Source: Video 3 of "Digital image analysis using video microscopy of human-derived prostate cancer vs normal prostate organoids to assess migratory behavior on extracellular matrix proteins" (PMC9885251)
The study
The authors grow organoids from needle cores of tumor and grossly normal regions of prostates removed from hormone-naïve patients with localized cancer. They plate them on glass-bottom dishes coated with one of two matrix proteins, Laminin-332 (normally secreted by prostate basal cells) or Laminin-511 (found around smooth muscle and nerves), and film them. The identity of the cells within the organoids was not confirmed.

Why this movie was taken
It is the representative example of a tumor-derived organoid on Laminin-332. The organoid was taken out of Matrigel and plated on the coated dish at 37°C. Single greyscale panel, apparently transmitted light; no fluorescent marker is described. One image per hour, 24 frames, with a printed clock from 0 to 23 hr. Scale bar 100 µm. In the study, outlines were turned into binary masks and measured for circularity.

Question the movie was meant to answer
How does the shape of a tumor-derived organoid behave over time on Laminin-332, and when does any change occur?

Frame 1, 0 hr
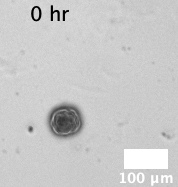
The organoid is a compact ball of human prostate epithelial cells grown from a tumor core, held together by cell-cell junctions (in epithelia generally, E-cadherin linked to contractile actin) that pull the cluster toward a sphere. Until now it sat in Matrigel, with matrix on all sides. On the dish it meets matrix on one face only, Laminin-332, a basement-membrane protein that epithelial cells elsewhere bind through integrins α3β1, α6β1 and α6β4. Only α6β4 builds hemidesmosome-like anchors. In keratinocytes those form on cell-assembled Laminin-332 but not on a purified coating, which instead promotes migration [PMC3341393]. Most prostate carcinomas lose α6β4 and keep the two β1 receptors [PMC2570216], though neither receptors nor cell types were checked here. The experiment probs a contest: if cohesion and cortical tension win, the organoid stays round; if adhesion and protrusion win, cells should flatten onto the laminin and break the circular outline.

At 0 hr cohesion dominates. The organoid is nearly circular, roughly 75-80 µm across, with a smooth, slightly scalloped border where surface cells probably bulge. Its centre absorbs or scatters the most light, as expected of a thick, multilayered cluster, though a lumen cannot be judged. No lamellipodia or escaping cells are visible, so it has settled at most loosely and has not begun to spread.

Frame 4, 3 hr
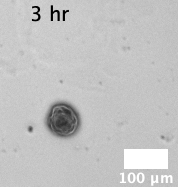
The organoid still holds together as a ball, and cohesion is still winning over adhesion to Laminin-332, but its cells are not idle. Its surface bulges and interior pattern differ at each hour, with the border briefly more angular at 2 hr. Its centre wandered about 10 µm in the first hour and had come partly back by 3 hr, while the speck beside it and the debris elsewhere stayed put. The cluster is therefore probably not yet firmly anchored. Its cells may be rearranging and changing cortical tension, or the whole ball may be rolling or rotating. Epithelial organoids elsewhere can rotate as a unit, but hourly images cannot separate these possibilities here.

The outline never becomes more than about 10% longer than it is wide, and its long axis points a different way each hour, while the diameter stays at about 78 µm. A slightly uneven ball turning, or cells reshaping its surface, explains this better than growth or steady elongation. No flat lamellipodial skirt, protruding strand or escaping cell is visible, so integrin engagement, if it has begun, has not yet produced visible spreading.

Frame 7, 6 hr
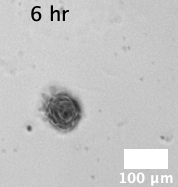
The organoid has begun to break its round outline: cells on one flank are pushing out over the Laminin-332, so adhesion and protrusion are starting to win locally over cohesion. At 4 hr it was still a closed, slightly oval ball. By 5 hr a few faint projections appeared on one flank, and by 6 hr several wedge- and finger-like ones, roughly 10 to 20 µm long, fringe that side. Some are pale and broad-based, as expected of thin lamellipodia, probably built by Rac- and Arp2/3-driven actin assembly downstream of laminin-bound integrins. Others are about as wide as a cell body and may be whole cells edging out of the ball. Blebs or dying cells are a less likely alternative.

Between 5 and 6 hr the body also shifted about 20 µm, roughly toward the protruding flank, and its footprint widened. Traction from these edge cells could be pulling the still-cohesive mass, although rolling could contribute. The opposite side remains rounded, and no cell has visibly detached. The smooth bright rim has broken up, consistent with flattening, though focus may contribute.

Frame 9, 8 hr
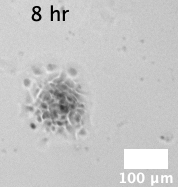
The organoid is now wetting the Laminin-332: adhesion and traction have overcome the tension that held it round, and the ball is collapsing into a spreading, crowded sheet. At 7 hr cells emerged mainly from the flank that protruded first, around a still-compact core. By 8 hr cells were moving out on all sides and individual cells were visible almost to the centre, where the darkest patch is probably still multilayered.

The footprint widened from about 100 to 160-180 µm, with the leading side advancing roughly 25 µm per hour, far too fast for division. Cells are probably flattening and crawling on integrin-anchored, actin-driven lamellae. The leading cell bodies look separate, but pale lamellae may still link them, so collective spreading is likelier than proven scattering. The nearby speck, previously still, shifted about 10 µm toward the organoid as the edge arrived, perhaps pulled by a lamella.

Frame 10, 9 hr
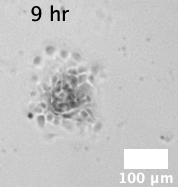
The organoid is now migrating as well as spreading, as its cells turn adhesion to Laminin-332 into directed, group-scale movement. The front advanced about 40 µm in an hour, up from roughly 25, on the side where protrusion began. The opposite border barely moved or drew in slightly, so the mass has gained polarity. Debris elsewhere stayed put, which rules out stage drift.

The front bodies form a spaced arc ahead of the core, with pale material between. They are probably the thick nuclear regions of very flat cells whose thin lamellae still join them, which favours collective migration, although junctions cannot be resolved. The core followed by about 20 µm and stays crowded and probably multilayered. Its trailing edge is now sharp and curved, with elongated cells lying along it, perhaps because residual cohesion and tension hold this part together while the front pulls.

The dark speck beside the sheet moved about 25 µm the same way, so it is probably attached to a cell, or is itself a rounded cell.

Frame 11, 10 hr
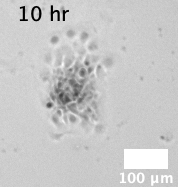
The organoid is now moving as a cohesive, polarised sheet, with leader-like cells advancing over Laminin-332 and the rest following at different speeds. Four front cell bodies appear to keep their order and spacing while moving about 40-60 µm in the hour (roughly 25-50 µm if hourly sampling has swapped identities). This supports the idea that thin lamellae link them. Just behind, cells lie elongated along the direction of travel, as expected if traction passes rearward through junctions.

The advance has veered sideways: the flank bearing the dark speck drew in, and the speck travelled about 50 µm with it, so it is probably attached to a cell or is one. Rear-most cells barely advanced, so the sheet stretched from about 210 to 245 µm without widening. The core is looser and its sharp curved rear edge has broken up, so the tension I suggested there was at most temporary. Cells are probably leaving the remaining multilayer to join the sheet, although none can be followed individually.

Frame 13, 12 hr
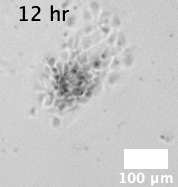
The organoid keeps converting its multilayer into a migrating sheet, and the cells now pull in more than one direction. The front advanced roughly 35 µm by 11 hr and turned obliquely by 12 hr, reaching the edge of the field, so leaders may have left view and its length (at least 290 µm) is a minimum. Front cell bodies are farther apart, with thin bright borders running between many of them. This fits stretched, still-connected cells, though some junctions may have loosened.

The core trailed by only about 20 µm. At 12 hr elongated cells radiate from one flank like a fan, and outlying bodies and pale lamella-like material extend beyond it. That flank's drawing-in at 10 hr was therefore temporary. The opposite rear flank has drawn into a smoother oblique border, probably through detachment and contraction. Cells are probably still peeling from the core onto free Laminin-332. No division is evident, so spreading explains the larger footprint better than proliferation.

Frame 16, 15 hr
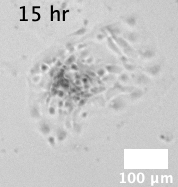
The organoid's sheet is repolarising: its cells have lost their single direction and now form two fronts on either side of a slow core. The original front barely advanced by 13 hr, then swung sideways and gained roughly 30 µm in each of the next two hours, while cells withdrew from the ground it had taken. The second front took shape by 13 hr, when flat cells reached some 20-40 µm beyond the flank that had fanned out. They lined up around the former rear, and four flat cell bodies there appear to travel about 50 µm together between 14 and 15 hr, keeping order and spacing. Both fronts now press toward the flank whose border had smoothed at 12 hr, so that drawing-in was also temporary.

Spindle-shaped cells lie alongside the turned front, perhaps stretched by tension carried through junctions. A tapered cell left on the abandoned side may still be retracting its tail. The core keeps almost the same extent but looks looser and less dense, as if it is feeding cells into the sheet. Steering probably reflects shifting Rac activity and competing traction. Compact round cells could be loosely attached, dividing or dying.

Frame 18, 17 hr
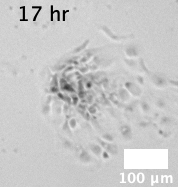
The organoid's two fronts are converging, so its cells are regaining a shared direction rather than pulling apart. The former rear cohort, three flat cells with one compact cell, appears to keep its order and spacing at roughly 60-70 µm per hour, curving round toward the original front. Such coordination favours linked cells, although junctions remain unresolved. The original front reached the field edge by 16 hr, then turned toward the same flank, so leaders may be out of view. Debris there shifted about 10 µm toward the cells by 17 hr, perhaps pulled by an unseen lamella.

The border behind both fronts drew in by roughly 30 µm, while the core followed by only 10-20 µm. Its cells now look angular and strap-like, probably stretched by the fronts, though focus may contribute. A pale gap, wider than a cell, opened inside the core at 16 hr and is still there at 17 hr. Cells pulled apart there may have bared or thinned the layer, although an opened lumen is possible. On abandoned ground, a thin strand ran into stretched cells trailing the original front at 16 hr and lies alone by 17 hr. It is probably a tail left behind because laminin adhesion there released more slowly than the sheet advanced.

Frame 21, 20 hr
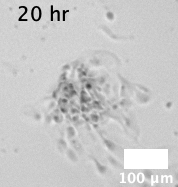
The organoid is splitting into a slow core and fast outgoing cells, so traction now seems to exceed cohesion along parts of its sheet. Flat cells from both fronts kept curving toward one flank, and the compact cell riding with the former rear cohort moved about 45 and then 60 µm in successive hours before nearing or leaving the field. By 18 hr long strands linked the core to that flank. By 20 hr several teardrop or spindle cells pointed outward with tails toward the core, and open ground separated them. Some have probably detached, although faint lamellae could persist and leaders are out of view.

The core stays crowded and crept only about 5 µm per hour, perhaps held by cohesion or stable laminin anchorage. It is not intact, however: the pale gap inside it has widened to roughly 25 µm across, so its cells are being drawn apart or thinned there too. From 18 hr cells also pushed out on the side facing away from the common flank, and at 20 hr a broad, arc-edged lamella spread from another side, so the regained common direction was incomplete.

The curved structure on abandoned ground has neither moved nor changed shape for three hours, so it is more likely a shed tail or residue than a live cell.

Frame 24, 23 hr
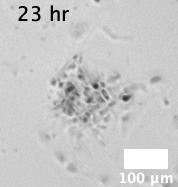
The organoid is now shedding cells from its slow core, so dispersal, and not only collective spreading, has become part of its response to Laminin-332. The broad lamella at 20 hr belonged to a cell that moved off at roughly 20-40 µm per hour and stands alone by 23 hr. On another flank, a flat cell stretched a long tail by 21-22 hr. By 23 hr it appears shorter, denser and turned aside, as expected if its tail released through contractility and integrin turnover.

Separation is not always solitary: two cells probably lost their core-directed tails after 21 hr, then swung around the core together, keeping their order and spacing, perhaps through unseen lamellae.

The core has moved only about 10 µm but looks looser and more granular. One dense, round body in it has kept its place since about 17 hr and grown darker, longer than mitotic rounding usually lasts, so that cell is more likely dying or poorly attached than dividing. A second became dense within an hour, at the core's edge at 22 hr, and could be dying, dividing or detaching. Overall, roundness failed at 5-6 hr, well before this fragmentation, which suggests that adhesion overcame surface tension first and cell-cell cohesion later.

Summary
The tumor-derived organoid behaves as a contest between cell-cell cohesion, which keeps it round, and adhesion to Laminin-332, which lets its cells flatten and crawl. Cohesion dominated from 0 to 4 hr: the ball, about 75-80 µm across, shifted and bulged but stayed closed. At 5-6 hr cells protruded from one flank, and by 8 hr the ball had collapsed into a sheet 160-180 µm wide, too fast for growth. From 9 to 12 hr the sheet polarised and stretched to at least 290 µm, with leading cells keeping their order and spacing, as expected if thin lamellae join them. From 13 to 17 hr a second front formed, the two curved toward a common flank, and a gap opened in the core. From about 18 to 23 hr outgoing cells separated while a crowded core crept about 5 µm per hour. The likely machinery is β1 integrin binding (α3β1 and α6β1, which most prostate carcinomas keep while losing α6β4 [PMC2570216]), Rac-driven protrusion and contractile tail release. None of it was labelled, and neither tumor nor basal identity was confirmed.

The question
The organoid loses its round shape early and does not return to a compact ball within 23 hr. It is nearly circular at 0 hr and still closed at 4 hr. Faint projections at 5 hr become obvious by 6 hr, and its outline is irregular by 8 hr, elongated at 10 hr, asymmetric at 17 hr and fragmented at 23 hr. A rough outline of the body gives a circularity near 1 through 4 hr, slightly lower at 5 hr, about 0.8-0.9 at 6 hr and about 0.5 at 8 hr. Later values depend on faint lamellae, detached cells and cells leaving the field. The movie answers the question clearly for one organoid, with timing good to about an hour.

The study's companion movies, one organoid each, show that losing roundness is neither tumor- nor Laminin-332-specific. A normal-derived organoid on Laminin-332 stayed compact until about 10 hr, then spread and sent out spindle cells around a small core. A tumor-derived one on Laminin-511 protruded at about 3-6 hr but spread more slowly and evenly. A normal-derived one on Laminin-511 stayed compact until about 17-20 hr. This organoid's early, abrupt, polarised collapse may be distinctive, but single examples from different patients or cultures cannot establish that.

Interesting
1. The organoid waits 4-5 hr, then spreads abruptly; organoids in the companion movies also wait, for differing times. Surface cells may need to shed residual Matrigel or reorganise integrins and junctions. The delay is clear; its cause is a guess. Integrin-blocking antibodies and live actin imaging, with varied laminin density, would test it.

2. Small cohorts appear to keep their order and spacing while turning (8-10 hr at the front, 14-17 hr at the former rear). Linked cells could share traction and steering. I am moderately confident in the pattern, less so in identities at hourly sampling. Imaging every few minutes with labelled nuclei and E-cadherin, then cutting junctions by laser, would test linkage.

3. Fast outgoing cells separate from a slow core, suggesting cell types or states with different adhesion, or simply crowding. The normal-derived organoid on Laminin-332 also leaves a compact core, whereas a spheroid of the prostate line RWPE-1 on Laminin-332 spreads as a continuous, smooth-edged sheet. Cohesion may therefore differ between these cultures more than the ability to spread. Staining the same organoid afterwards for p63, keratins 5 and 8, AMACR, E-cadherin and integrin β4, plus viability and division markers, would help separate these.

